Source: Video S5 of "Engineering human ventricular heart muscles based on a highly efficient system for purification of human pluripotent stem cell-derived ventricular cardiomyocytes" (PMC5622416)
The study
The authors edit human pluripotent stem cells so that a selection marker is made along with MLC-2v (gene MYL2), a protein of ventricular heart muscle. They turn the cells into heart muscle cells, select the marked ones, and test their properties, alone and with other cells.

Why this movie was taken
It belongs to the co-culture test. EGFP-positive human cardiomyocytes (MYL2-EGFP/w, one edited allele), selected by flow cytometry, were plated with ventricular heart cells from 1-day-old rats; the stated mixing ratio is 3:1, but the text is unclear about which cell type is in excess. One view overlays bright field and EGFP fluorescence. Green is EGFP, a separate protein made from the edited MYL2 gene; the rat cells carry no EGFP. The whole image has a green tint. No treatment is mentioned. Whether the human cells come from embryonic or induced stem cells, the culture age, frame interval and scale are not given.

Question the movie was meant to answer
Do the green human cells and the unlabelled cells around them move, and if so, how do their movements relate in time?

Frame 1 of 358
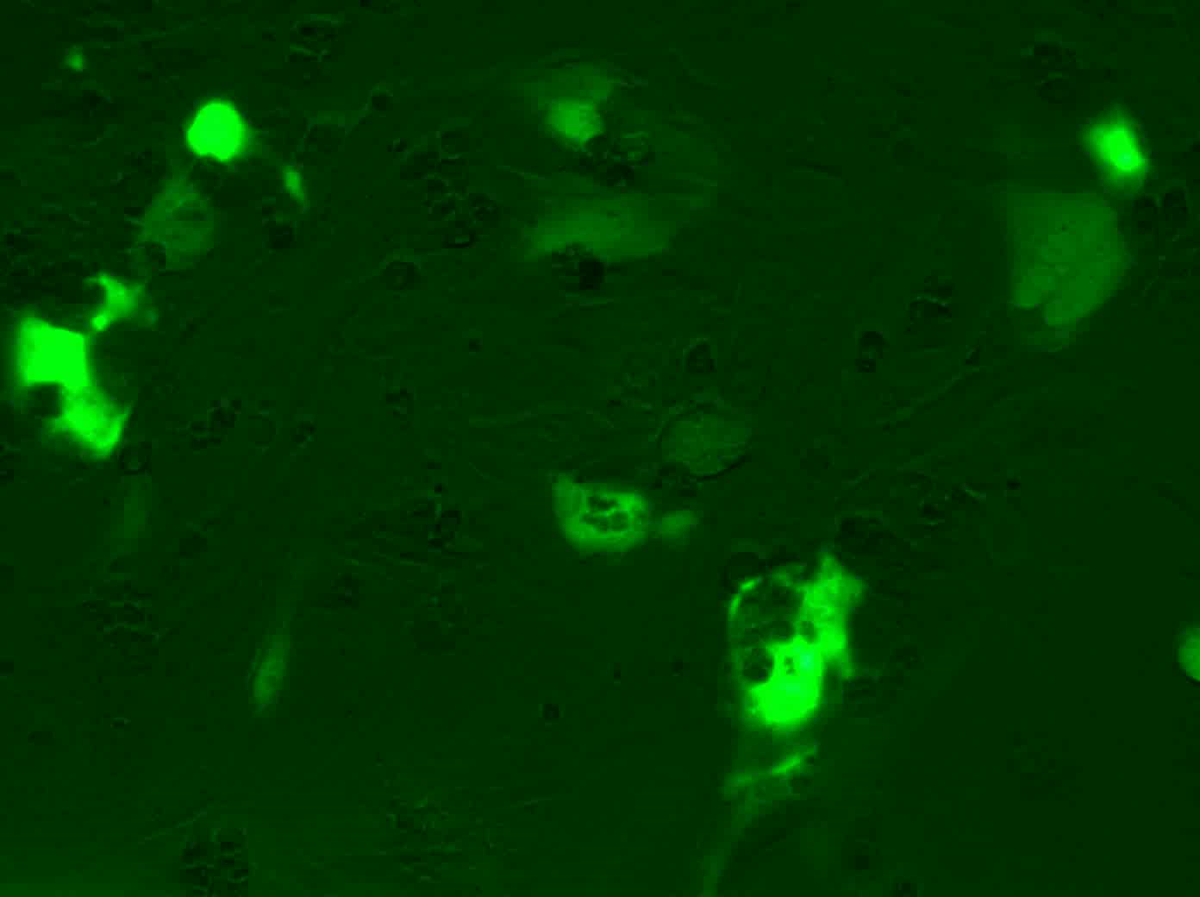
The human ventricular cardiomyocytes sit here as scattered single cells and small clusters within a mostly unlabelled layer, so most of their possible partners are probably rat ventricular cells. That layer may also hold rat fibroblasts or human cells without EGFP, since lacking the reporter does not prove rat origin. EGFP, made from the edited MYL2 gene, marks human cells that have adopted a ventricular programme; it reports gene expression, not calcium or contraction. Its level differs widely: compact cells are intense while broad, flattened ones are faint, probably reflecting both expression and cell thickness. Several labelled cells contain rounded areas that exclude EGFP, perhaps vacuoles or overlying debris.

In heart muscle generally, an action potential admits calcium, which releases more from the sarcoplasmic reticulum and makes sarcomeres shorten. Gap junctions pass the excitation to neighbours, while adherens junctions and desmosomes transmit the force. The movie asks whether human and surrounding cells move, and whether in step. Shared timing would fit electrical coupling, but a beating neighbour could also drag a passive cell, and independent pacemakers can briefly coincide.

At this instant the labelled cells appear attached, many spread and some closely apposed to unlabelled neighbours. One still frame cannot show whether any cell is contracting or relaxed.

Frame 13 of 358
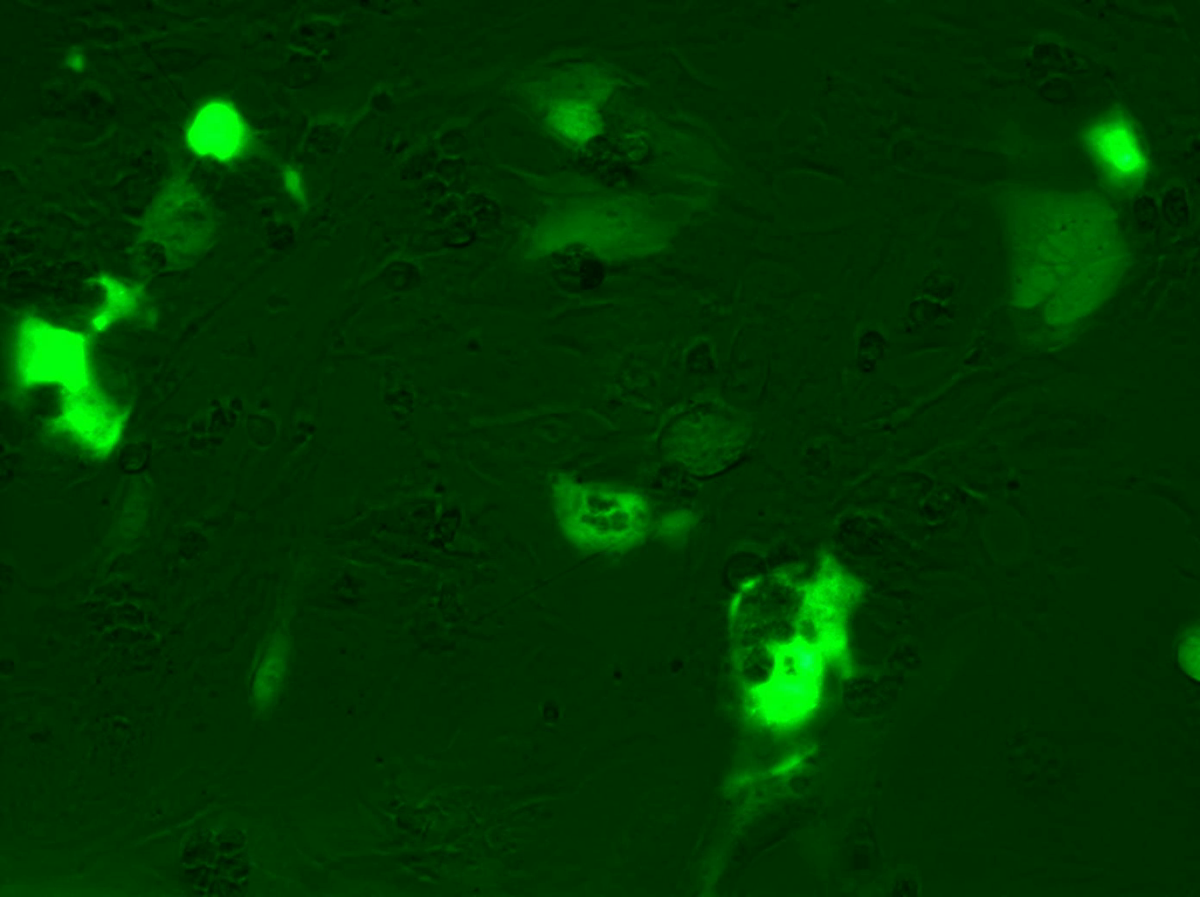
The culture is relaxing from a contraction as the movie opens. Between frames 8 and 9 the human cardiomyocytes and the unlabelled cells around them recoil together: the faintly fluorescent rounded cell moves back by just under one hundredth of its width, the thin rim of the bright cluster returns, and the granules of the layer between them spread apart again. By frame 13 roughly four fifths of the displacement is gone. In heart muscle generally, this is when calcium is pumped back into the sarcoplasmic reticulum and out of the cell, cross-bridges detach and stretched structures restore resting length.

Both populations recoil in the same step, so no order can be read between them. Shared excitation would give this, but so would human cells being pulled by contracting neighbours and let go with them.

EGFP stays steady, as expected for a stable protein that reports MYL2 expression over hours to days. The sharpening of the unlabelled cells during the first frames is video compression, not a cell response.

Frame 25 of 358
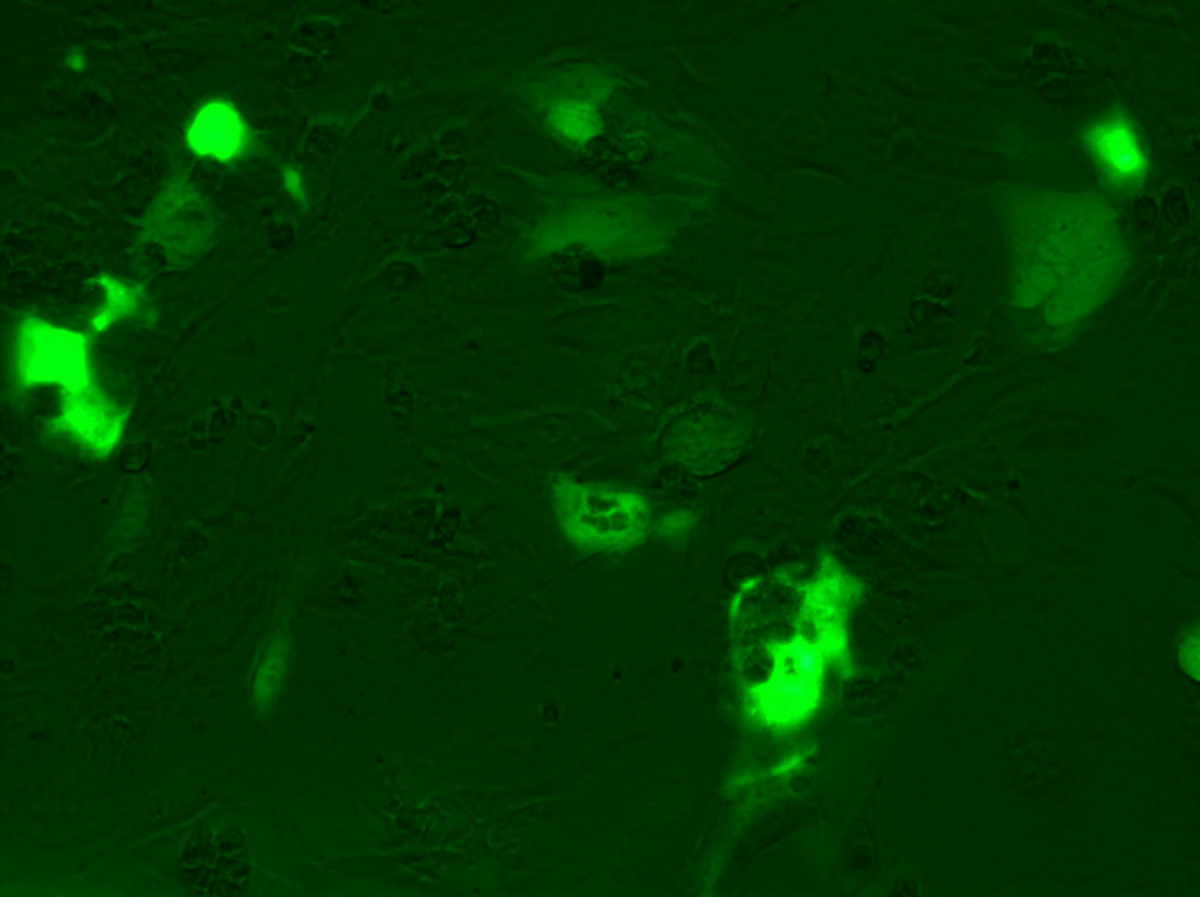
The culture finishes relaxing and comes to mechanical rest. At frame 21 the unlabelled layer beside the human cell chain, and the layer above the bright cluster, give back the last part of their contraction displacement. Most human cardiomyocytes move far less in this step, because they had nearly reached resting position already. One exception is the faint, elongated human cell lying within the granular layer, which drifts back with its surroundings and is probably carried by them.

After that both populations hold still, in a diastole-like state with few active cross-bridges and length set by adhesions and passive elasticity. In cultured heart muscle such a pause ends when a pacemaking cell depolarises to threshold and excites its partners; EGFP cannot show that, because it reports neither voltage nor calcium. The slightly later end of relaxation in the unlabelled layer could reflect slower force decay there or simply its larger excursion, so it does not yet bear on coupling.

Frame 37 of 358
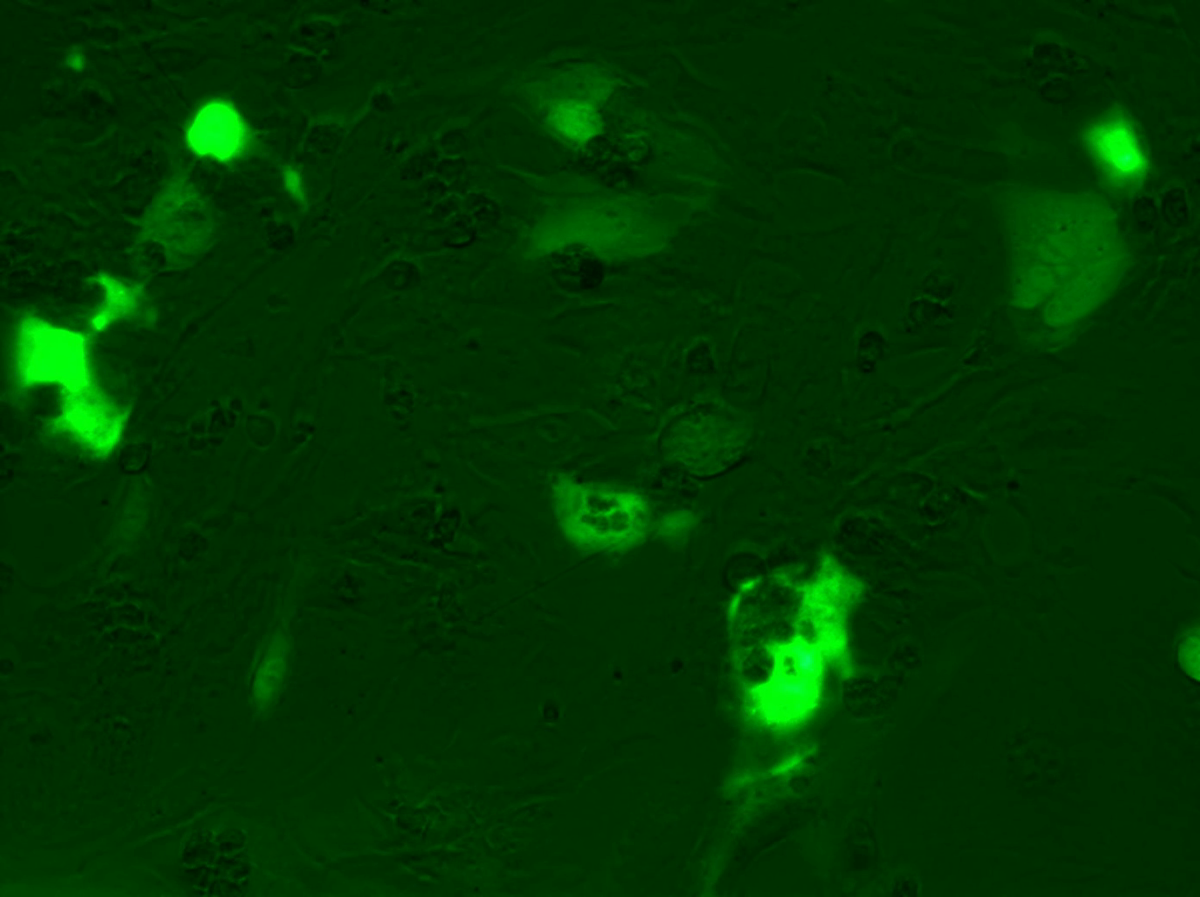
A contraction begins in both populations. At frame 34 the unlabelled layer between the faintly fluorescent rounded cell and the bright cluster draws together, and the granular layer beside the human cell chain shifts along it. In the same step the rounded human cell is displaced toward that contracting patch, the cluster's thin rim swings outward, the small star-shaped human cell above the block-shaped one is drawn away from the gap beside it, and the notched border of the large flat human cell moves away from its bright compact neighbour.

In heart muscle generally, calcium released from the sarcoplasmic reticulum now engages cross-bridges and sarcomeres shorten. Most human cells already show about half to three quarters of the excursion they had before the first relaxation, and most unlabelled regions a little less. The picture is renewed only about every 12 frames, so a lead of either population inside that step cannot be seen. Simultaneous onset fits shared excitation; human cells being pulled by neighbours would look similar.

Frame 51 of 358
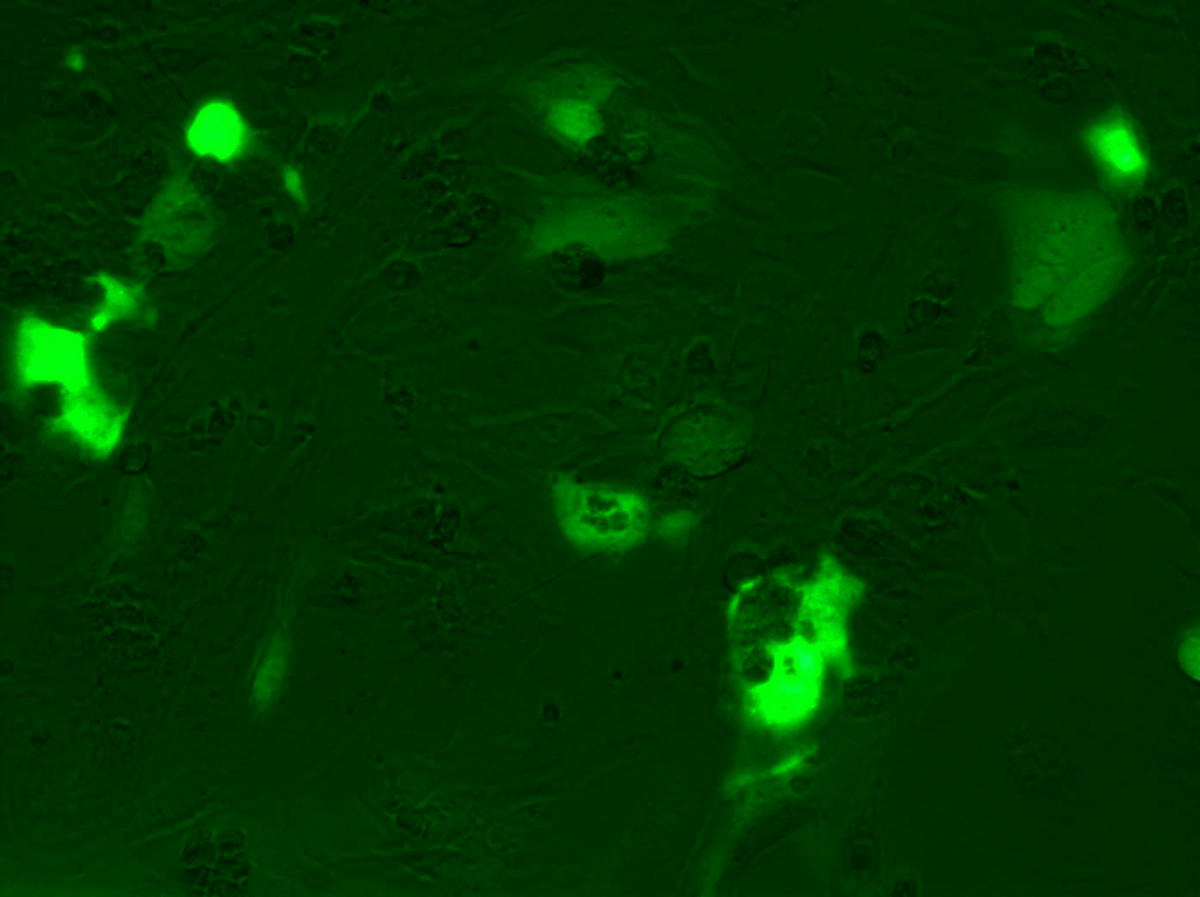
The contraction continues and deepens. Both populations are already displaced at frame 37, and at frame 47 the unlabelled layer shortens further: the layer above the bright cluster moves about half as far again, and the granular layer beside and below the human cell chain roughly doubles its displacement. Several human cells gain less. The faintly fluorescent rounded cell and the notched border of the large flat cell move only slightly beyond their earlier positions, as though they had approached their limit sooner.

The human and unlabelled cells thus stay contracted together, but parts of the unlabelled layer approach peak a little later. Different contraction speeds, slow spread of excitation or differing stiffness could cause that. The bright round human cell at the top of the chain and the spindle-shaped cell below hardly move, so having EGFP, and thus a ventricular programme, does not guarantee visible participation. Cells held far from the contracting patches may simply not be pulled, or may not be beating.

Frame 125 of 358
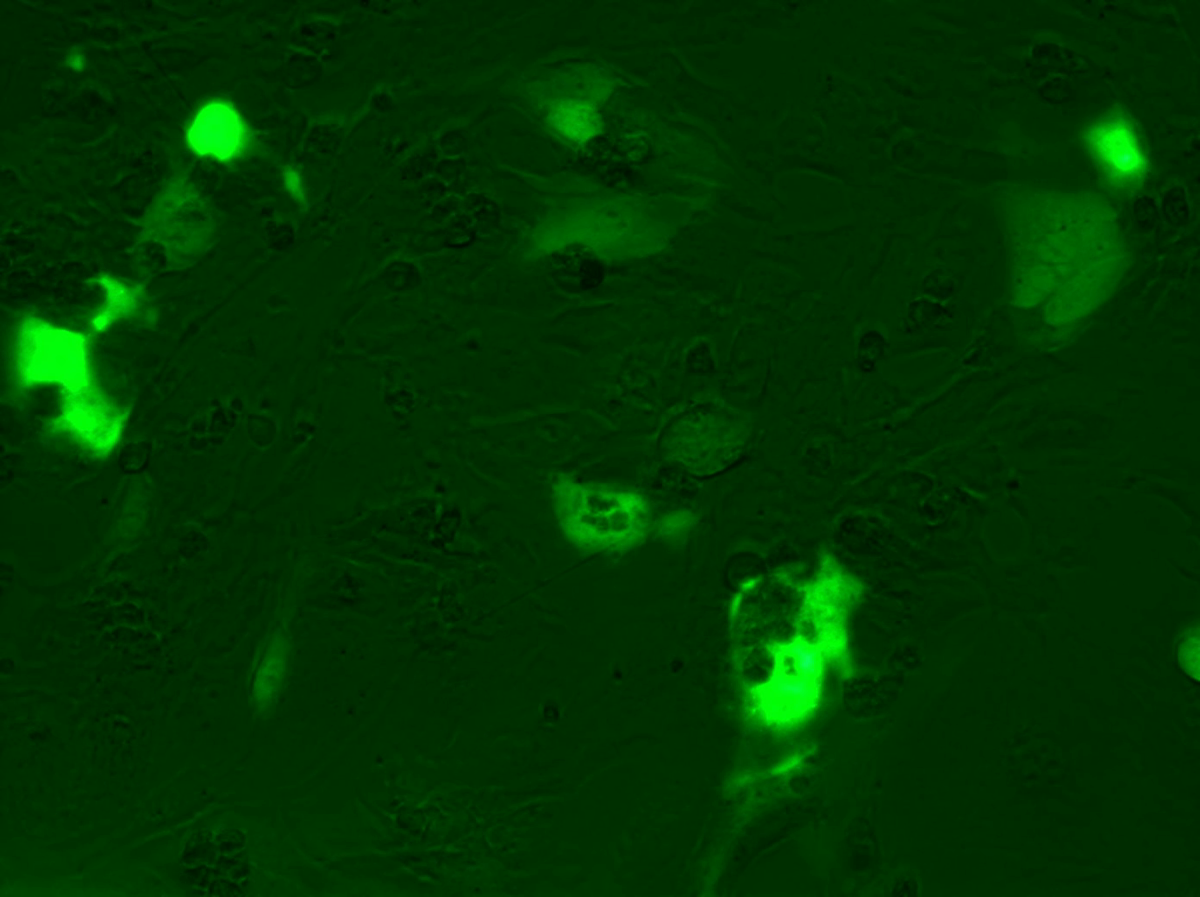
The culture relaxes, rests, and then completes another full beat. Both populations recoil at frame 59 and stay at rest until frame 84. At frame 85 the human cardiomyocytes and the unlabelled layer are displaced again, along the same directions as before; they remain contracted through frame 109, recoil at frame 110, and are at rest at frame 125. This onset comes about 50 frames after the previous one, so the movement is recurrent.

During the beat the unlabelled layer draws together at several separate foci: above the bright cluster, in the granular layer beside the human chain, and near the middle of the culture. The rounded human cell, the cluster's rim and the notched border of the large flat cell move with them, and the dark body under the other flat human cell is lifted toward its host. Ground between the foci stays nearly still, so one focus is unlikely to be pulling all the others. Shared electrical excitation of the foci is therefore a good explanation, although whether each human cell shares it or is towed remains open. EGFP stays steady.

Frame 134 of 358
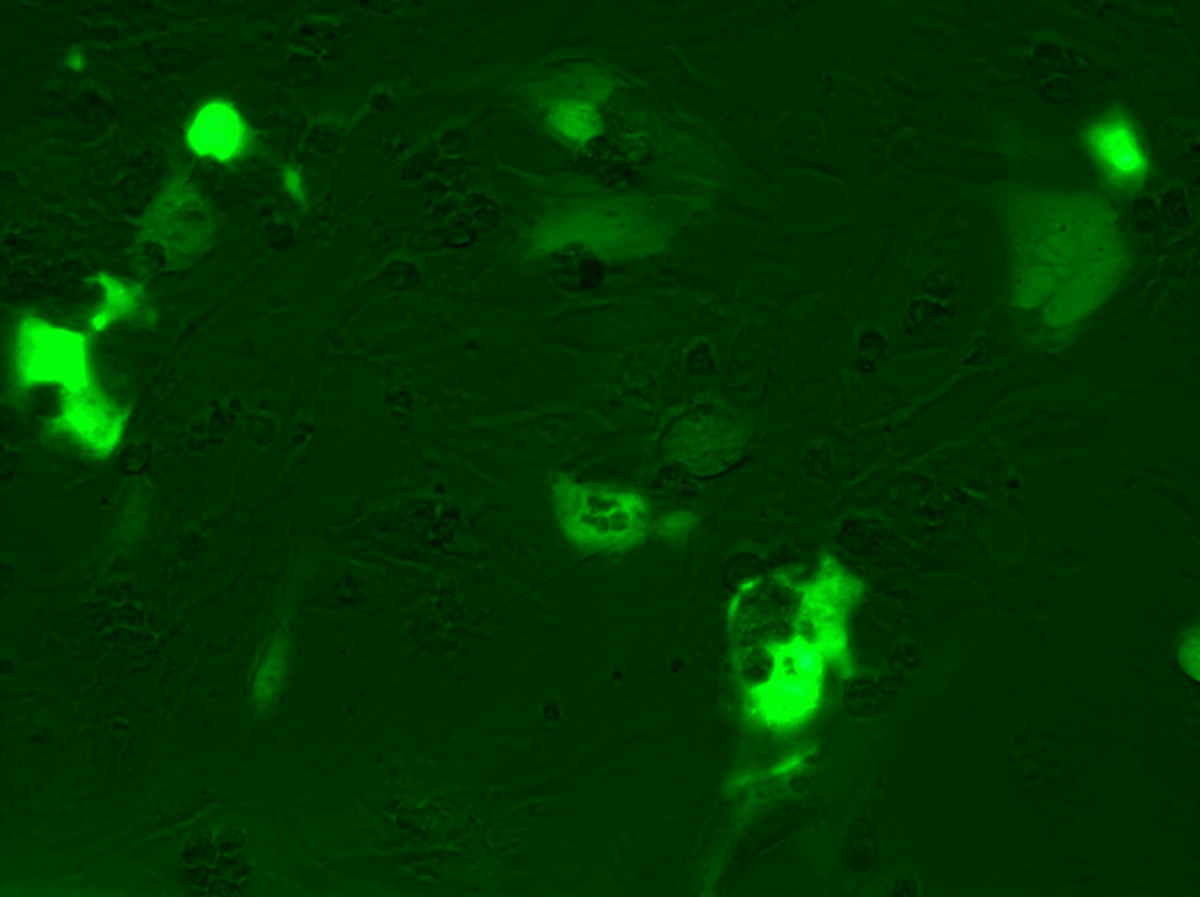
The culture passes from rest into a new contraction at the very end of this interval. Until frame 133 both populations hold their resting positions; at frame 134 the human cardiomyocytes and the unlabelled cells are displaced together. The rounded human cell moves toward the layer above the bright cluster as that layer draws inward, the cluster's thin rim is pulled outward, and the notched border of the large flat human cell shifts again in the direction it took in earlier beats.

The outward swing of the rim is thus part of contraction, not recoil: when one patch of an attached layer shortens, its neighbours are stretched or displaced toward it. The onset again falls about 50 frames after the last, as expected if a pacemaking cell sets a regular rhythm. Both populations change in one step, which shows a shared beat to within the interval at which the picture is renewed, but does not say which cell excites or pulls which. EGFP remains steady.

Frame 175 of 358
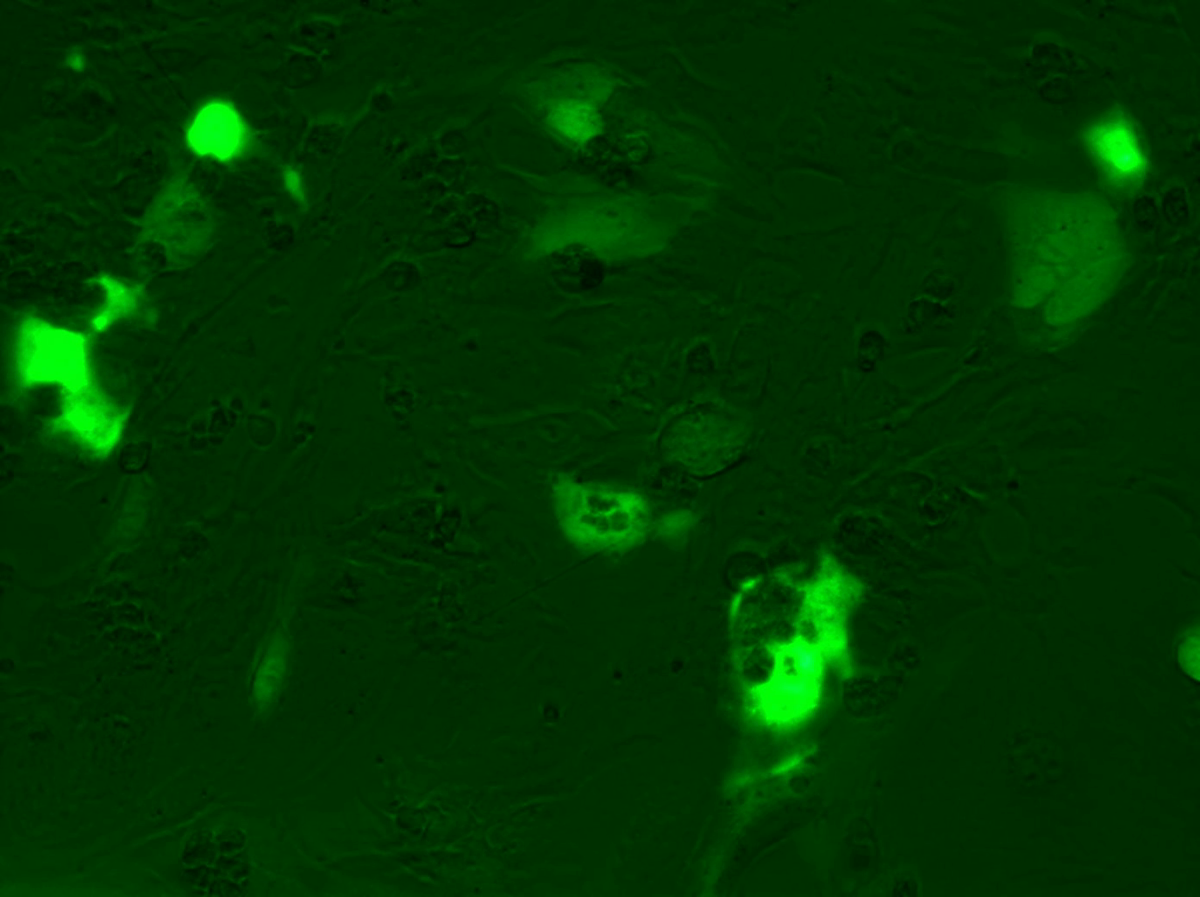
The culture stays contracted, then relaxes and rests. From frame 134 to 159 the human cardiomyocytes and the unlabelled layer remain displaced. At frame 146 several human cells, including the large flat one and the star-shaped cell above the block-shaped one, have already given back a quarter to a half of their excursion, while most of the unlabelled layer has given back little and parts of it none. At frame 160 both populations return to resting position, and they are still there at frame 175.

The beat therefore ends in both populations, with some human cells beginning to release slightly before many unlabelled ones. Faster calcium removal or force decay in those human cells would do this, but so would differences in stiffness or attachment, and other human cells follow the slower course of their surroundings. The repeat of the same sequence at the same sites makes a regular rhythm likely, driven by pacemaking somewhere in the coupled layer or by several cells in step.

